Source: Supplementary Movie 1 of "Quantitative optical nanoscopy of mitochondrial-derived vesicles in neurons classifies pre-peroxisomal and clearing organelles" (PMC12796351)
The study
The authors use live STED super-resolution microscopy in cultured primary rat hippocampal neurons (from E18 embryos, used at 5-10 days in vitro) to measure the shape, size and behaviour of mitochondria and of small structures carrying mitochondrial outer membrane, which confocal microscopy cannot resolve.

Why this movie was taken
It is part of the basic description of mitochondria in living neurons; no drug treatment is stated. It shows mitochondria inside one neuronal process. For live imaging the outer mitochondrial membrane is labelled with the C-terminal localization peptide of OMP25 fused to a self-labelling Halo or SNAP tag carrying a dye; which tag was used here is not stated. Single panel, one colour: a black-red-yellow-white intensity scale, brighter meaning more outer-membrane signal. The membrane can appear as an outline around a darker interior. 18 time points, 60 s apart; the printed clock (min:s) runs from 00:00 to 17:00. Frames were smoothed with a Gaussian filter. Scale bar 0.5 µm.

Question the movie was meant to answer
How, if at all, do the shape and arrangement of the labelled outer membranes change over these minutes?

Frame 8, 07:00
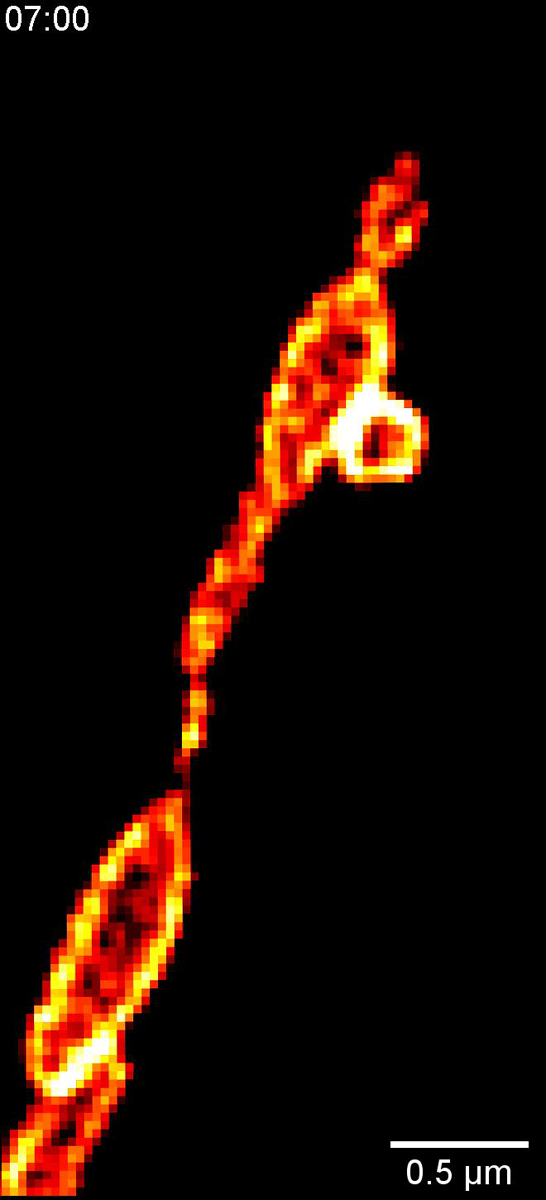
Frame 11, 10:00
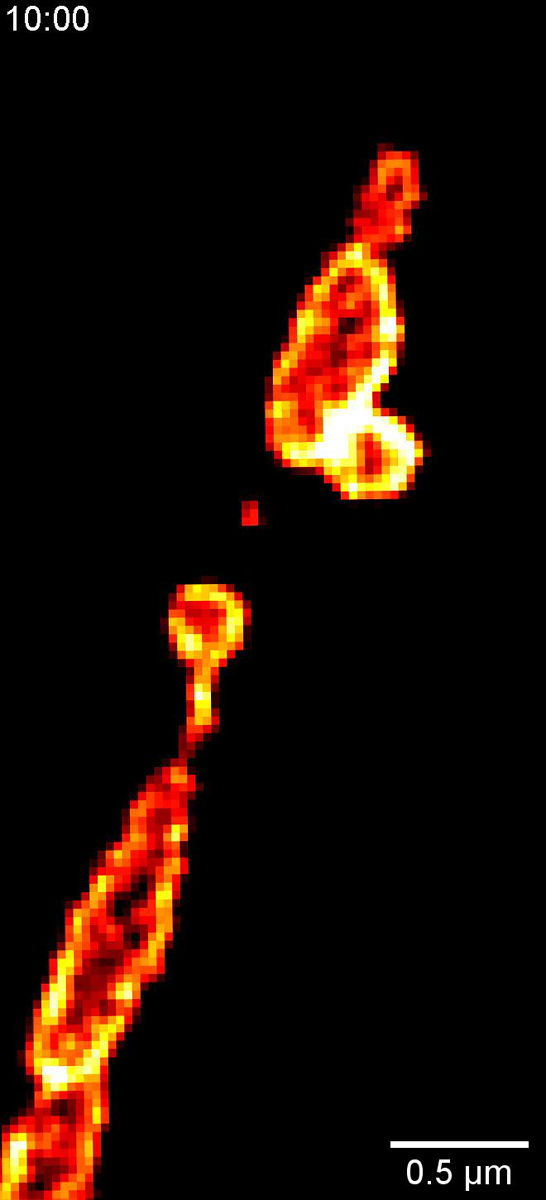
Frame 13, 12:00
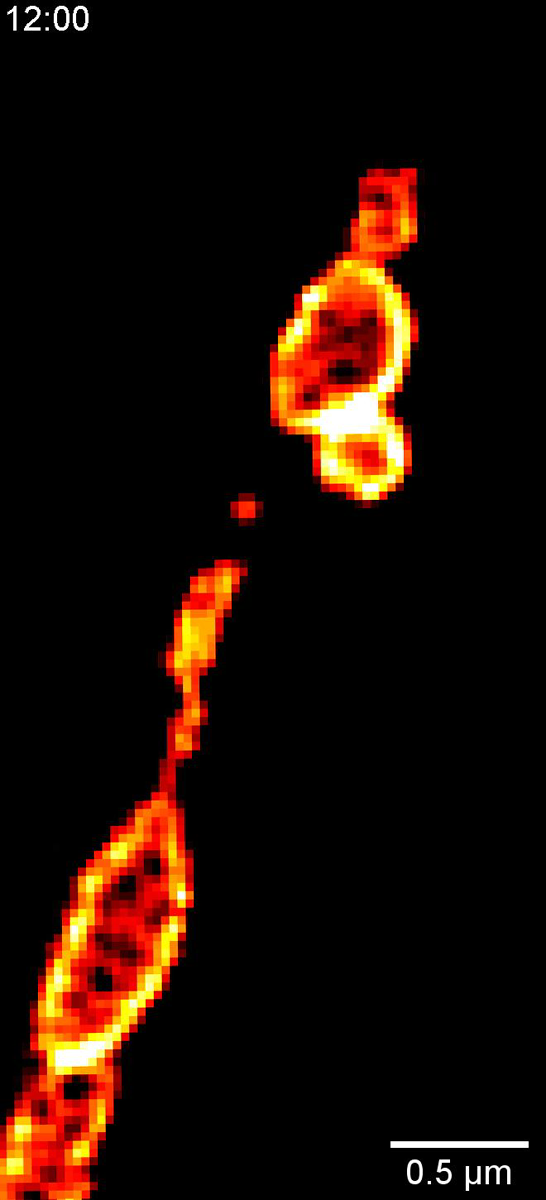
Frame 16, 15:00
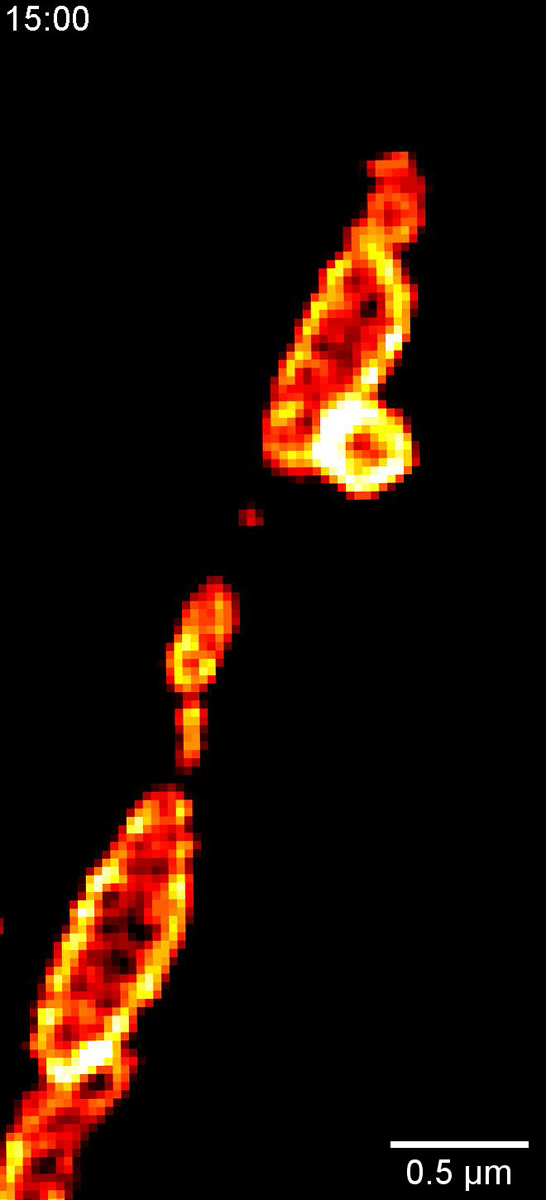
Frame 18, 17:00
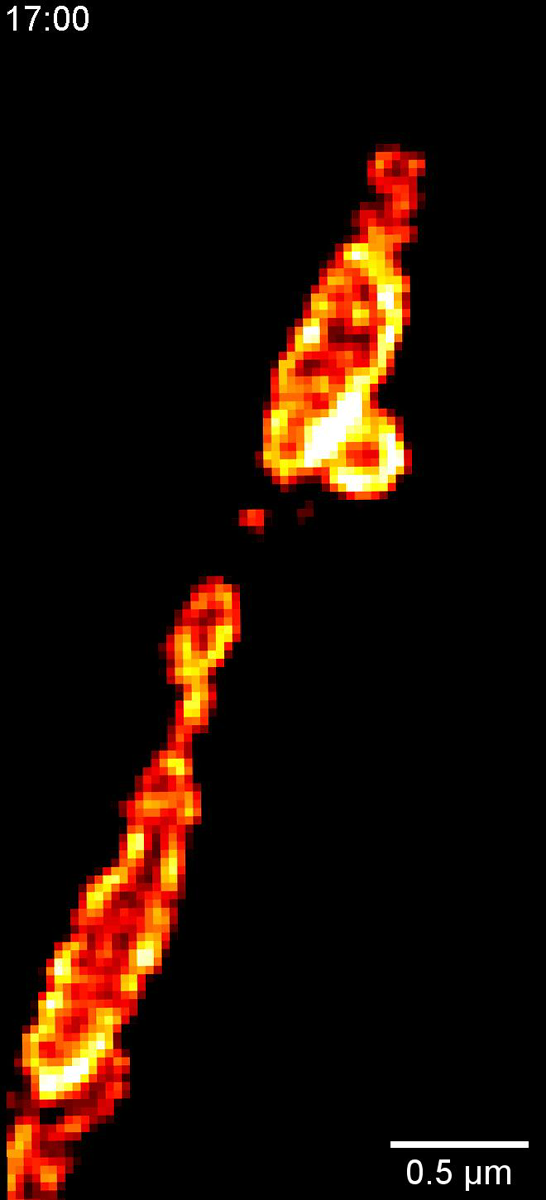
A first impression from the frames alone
The speck left at the break stays put for seven minutes, as if anchored. Seen: the speck appears in the same frame as the gap and stays within about 40 nm in all eight later frames, while the cut end, bulb tip and lower body each move by 0.1 µm or more. Established: a free particle of about 0.1 µm in cytoplasm would usually wander much further than this between frames 60 s apart. Inference: the remnant is held by ER, cytoskeleton, the nearby ring, or a membrane thread too faint to display. An anchored post-fission remnant would differ from a released transport vesicle. It may also mark a fixed structure that set the cut site.

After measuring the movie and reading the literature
Vesicle left at a mitochondrial break stays put
In one filmed event, when a mitochondrion in a neuron's process snapped in two, a roughly 90 nm bead of its outer membrane was left in the gap and stayed within about 35 nm in all eight one-minute frames, which suggests that something holds it, though what holds it was not tested.

What holds the spot was not tested: the movie has one colour, 60 s sampling and a clipped background, and this is one event.

When the thin tubule joining two swollen mitochondria breaks between 09:00 and 10:00, a small spot of outer membrane appears in the gap and remains in 8 of 8 later frames. It is real: no detached object is seen there before, and other background specks last one frame. Its centroid stays within 29 x 34 nm, about one native pixel, and its mean squared displacement does not keep growing. The bulb tip spans 115 nm and the ring shifts by up to 63 nm; the cut end and lower contact span roughly 110 and 90 nm. All four move more than the spot, though only two reach the 0.1 µm first claimed. Whole-field registration therefore does not explain the stillness. The spot lies on the tubule's former axis, about 0.12 µm from the narrowest neck, which suits a piece left behind.

A free 90 nm vesicle should wander much further, so restraint is a sound inference. ER, cytoskeleton, crowding and an invisible thread all remain. No bridge appears when frames 11-18 are combined, but the display floor would hide a faint one, and a second faint spot in frame 18 and a shoulder on the authors' profile keep a thread possible. That the spot marks a fixed cut-site structure has no direct support.

Stillness is common in the other movies. Near-still small structures occur in 4 of 5, including the one pinched-off bud that could be followed (Movie 2, 36 x 73 nm). Against calling it wholly ordinary, this spot is the stillest of those scaled, and two small objects elsewhere do move: a particle in Movie 2 by up to 0.60 µm in 30 s, a fragment in Movie 6 by about 0.3-0.4 µm. ER was not enriched at the still bead in Movie 6. In hippocampal neurons most peroxisomes and mitochondria stay near one place.

The source paper reports the vesicle, about 90 nm, circled in Supplementary Fig. 1j. Keyword reads of text and review file found nothing on its immobility. Tail-autotomy fission sheds similar vesicles, and yeast mitochondria can stay tethered to ER after division; neither, in the passages read, shows a remnant held at the break.

Verdict: correct observation, reasonable inference of restraint, unknown holder; a modest new case of small organelles staying put in neurites.

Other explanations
(1) Still joined by a membrane thread below the display floor, about 20%. For: the floor is 9 of 170 counts in the figure; frame 18 shows a second faint spot between speck and ring; the authors' profile #2 has a one-sided shoulder of about 0.2 of the peak, which ring blur could also give. Against: no continuous bridge in the mean or max of frames 11-18, a weak test because the background is clipped; the speck does not follow the bulb's 115 nm excursions. (2) Pre-existing fixed object beside or under the tubule, unmasked by retraction and perhaps setting the cut site, about 7%. For: its brightness would be hidden by the tubule. Against: on the tubule axis, appears with the gap, thinnest point 0.12 µm away. (3) Different particles at the same spot, under 3%: 8 of 8 frames within 35 nm, but 60 s sampling cannot strictly exclude it. (4) Noise or registration artefact, under 3%: stray specks last one frame, landmarks move against the speck. The holders (ER, cytoskeleton, plain caging) cannot be separated here. At the static bead of Movie 6, ER was not enriched (percentile 0.06-0.53 of the band in 10 of 10 frames), which goes against an ER anchor there, though bright ER lay within 3 px and the channels may not register exactly.

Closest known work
Nearest: PMC12796351 (source, opened): same vesicle and site; immobility not described in what I read. PMC10998583 (opened, passages): tail-autotomy fission of thin tubules, ER wrapping at 82.4% of divisions, sheds matrix-excluded outer-membrane vesicles; similar shape and product, but COS-7 under applied force, and no vesicle held at the break in the passages read. PMC6307868 (opened, passages): hippocampal neurons, about 60% of peroxisomes and 80% of mitochondria stay near one place, ACBD5 lowers long-range motion; same principle, different organelles, micrometre scale. PMC3654481 (opened, passages): yeast; without Gem1, resolved mitochondria stay tethered to shared ER; possible mechanism, no midzone remnant. PMC9725753 (abstract only): ER nodes for fission and fusion. Left as new: only that this one vesicle stays within about 35 nm of its birthplace for seven minutes.

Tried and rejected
Noise (other specks last one frame). Registration artefact (landmarks move relative to the speck). Threshold effect (three agree). Thread search in mean and max of frames 11-18: no bridge, but weak, as the background is clipped. ER enrichment at the static bead of Movie 6: not found. Cut-end finder failed in frame 13 and is approximate. Corrected from the first draft: the largest 30 s step of the mobile particle in Movie 2 is 0.60 µm, not 0.75 µm, and ring and lower contact move less than 0.1 µm. Not done: tracking in Movie 3; opening Fig. 9. Searches for vesicle motility in neurons and fission remnants gave no direct match.

